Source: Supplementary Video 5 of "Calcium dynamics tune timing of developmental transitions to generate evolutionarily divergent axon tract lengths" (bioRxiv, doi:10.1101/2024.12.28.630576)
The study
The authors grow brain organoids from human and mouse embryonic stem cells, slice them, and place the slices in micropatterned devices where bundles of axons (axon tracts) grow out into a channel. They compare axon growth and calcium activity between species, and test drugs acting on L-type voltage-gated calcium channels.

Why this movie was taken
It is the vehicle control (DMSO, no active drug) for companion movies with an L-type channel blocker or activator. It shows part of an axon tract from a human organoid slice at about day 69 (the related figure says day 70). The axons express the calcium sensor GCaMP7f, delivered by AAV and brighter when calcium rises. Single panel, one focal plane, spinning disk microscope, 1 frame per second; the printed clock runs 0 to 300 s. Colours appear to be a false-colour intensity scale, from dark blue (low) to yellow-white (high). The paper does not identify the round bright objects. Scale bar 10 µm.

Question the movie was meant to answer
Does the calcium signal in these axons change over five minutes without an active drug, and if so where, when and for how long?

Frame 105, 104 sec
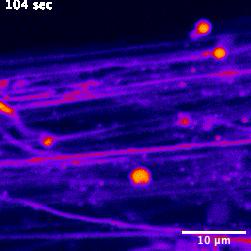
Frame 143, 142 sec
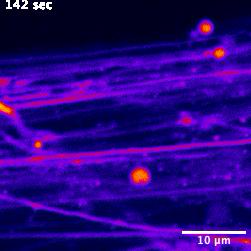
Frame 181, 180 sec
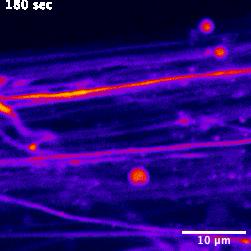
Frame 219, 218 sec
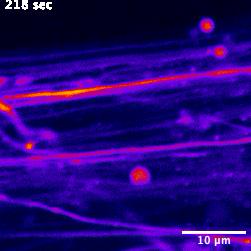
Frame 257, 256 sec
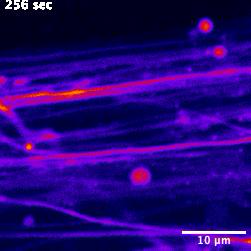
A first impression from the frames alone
Slow one-way calcium wave, then a plateau lasting tens of seconds, in a single axon. Seen: GCaMP7f rises first at the spindle end at about 160 s and reaches the far edge, nearly 40 µm away, at about 167-168 s (about 5-6 µm/s). The signal nearly doubles, stays high past 218 s, and neighbours such as the middle axon do not join. Established: a spike would cross this distance within one frame, and the sensor decays much faster than this plateau. Inference: regenerative store release or an injury-like influx relayed along the axon, which differs in kind from the brief transients elsewhere. If such events are common in resting human axons, a drug comparison that pools all calcium changes would mix two mechanisms.

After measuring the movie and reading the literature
A slow, long-lasting calcium wave in one axon
In one movie of a human lab-grown brain tissue slice, one nerve fibre lit up from one end to the other over about five seconds and stayed bright for over a minute, unlike the few-second flashes the paper plots; the cause is untested, and the paper's own measuring rule would probably shorten or miss such an event.

Untested first: nothing in this movie tests mechanism, because no drug, calcium-free medium or calcium-insensitive marker was applied. What follows is one event in one axon, in one of six movies examined.

Seen: in the vehicle control an axon of the upper tract brightens as a front. Half-rise times run from 161.1 s at the right edge to 166.5-167 s at the left (r2 0.96). The signal stays above half of its peak for 66-89 s by segment, peaks at 189 s and is near baseline by 300 s. Parallel traces hardly change (0.87-1.04 times, against 2.20) and the ridge does not shift at onset. The plateau is longer than first reported.

Two corrections. The front enters from the image edge, so the spindle need not be its source. The speed is 5.6-6.2 um/s by the movie's scale bar, but the paper's figures label the same bar fraction as 20 um rather than 10 um in what look like the fields of Videos 1 and 6, which would double it.

The same measurement gives half-rise times within 0.21 s for a 6 s event in the agonist movie, though another event there spans 1.4 s; Video 3 bursts start within 0.4 s. None of five other movies repeats the wave, with an imperfect detector.

Best guess: a self-relaying calcium wave, probably with store release (0.45). Several measurements pull the other way: a 10% foot along the whole axon before the front, a nearly simultaneous last third, and a rise that broadens from 4.4 to about 7 s. A prolonged depolarisation with graded build-up is therefore a serious rival (0.30); the almost silent nimodipine movie and the stepped mouse event are compatible with it. Injury is less likely, since the axon recovers and does not bead in view, but nothing is known after 300 s.

The paper does not report the event. It argues from spikes rather than waves, and its plotted human durations stop near 11-12 s. Its dF/F uses a 21-frame window; in my simulations that turns this event into a blip of 9-19 s, fragments or almost nothing. The authors' macro was not run. The plotted durations thus cannot exclude such events, but one axon does not overturn the drug result.

Nearest paper opened is PMC5214882, on netrin-evoked relay along mouse cortical axons. What is left is a single spontaneous, reversible case. Next step: re-measure the raw drug and DMSO movies with a fixed baseline and count slow fronts.

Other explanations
1. Prolonged depolarisation or sustained firing with graded calcium build-up, perhaps L-type: 0.30. For: early foot, nearly simultaneous last third, broadening rise; nimodipine movie almost silent; the mouse axon in Video 2 shows spikes stepping into a sustained rise with spatial lags of 4-5 s. Against: 5.4 s ordered gradient, against 0.21 s for one spike-like event.
2. Influx after a breach or injury off the right edge: 0.15. For: round bodies and a swelling that shrank before the event. Against: no beading in view and return to near baseline in about 2 min. Untested after 300 s.
3. Non-neuronal or migrating-cell process: 0.07. Against: synapsin promoter; GFAP cells about 0% at day 69. No marker in the movie.
4. Focus, drift or tilt: 0.03. Against: quiet neighbours, same ridge, fixed position at onset. A calcium-insensitive channel, the decisive test, does not exist here.

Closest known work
Nearest opened: PMC5214882 (passages read), mouse cortical neurons in microfluidic devices: axonal netrin-1 raises calcium activity in cell bodies, which the authors attribute to retrograde relay with ryanodine receptors. Same: developing cortical axons, proposed store-based relay. Differs: evoked, inferred between compartments; no front followed along a shaft in the passages read. What is left as new: one spontaneous, directly followed front with a plateau over a minute in a human organoid axon.
Abstracts only: PMC4061854 (spontaneous slow calcium 'waves' in rat hippocampal growth cones; local to the growth cone); PMC3264548 (calcium waves after axotomy in fly larvae; cut axons); PMC7614209 and PMC8973397 (calcium influx in injured peripheral axons).
Slit-2 growth cone-to-soma waves (Guan 2007) are cited in PMC5214882; not opened. Six searches of open abstracts; absence is weak evidence.

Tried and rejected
Focus, drift or tilt: not supported. Spliced frames: no jump. Saturation: plateau below the ceiling. Pure diffusion from the edge: worse fit, though the broadening rise is diffusion-like. Spindle as source: not shown. Repeat elsewhere: none clear; the Video 2 mouse event and the Video 1 local plateau were considered and set aside. A strand at the left near 276 and 290 s may be later activity or movement; unresolved.

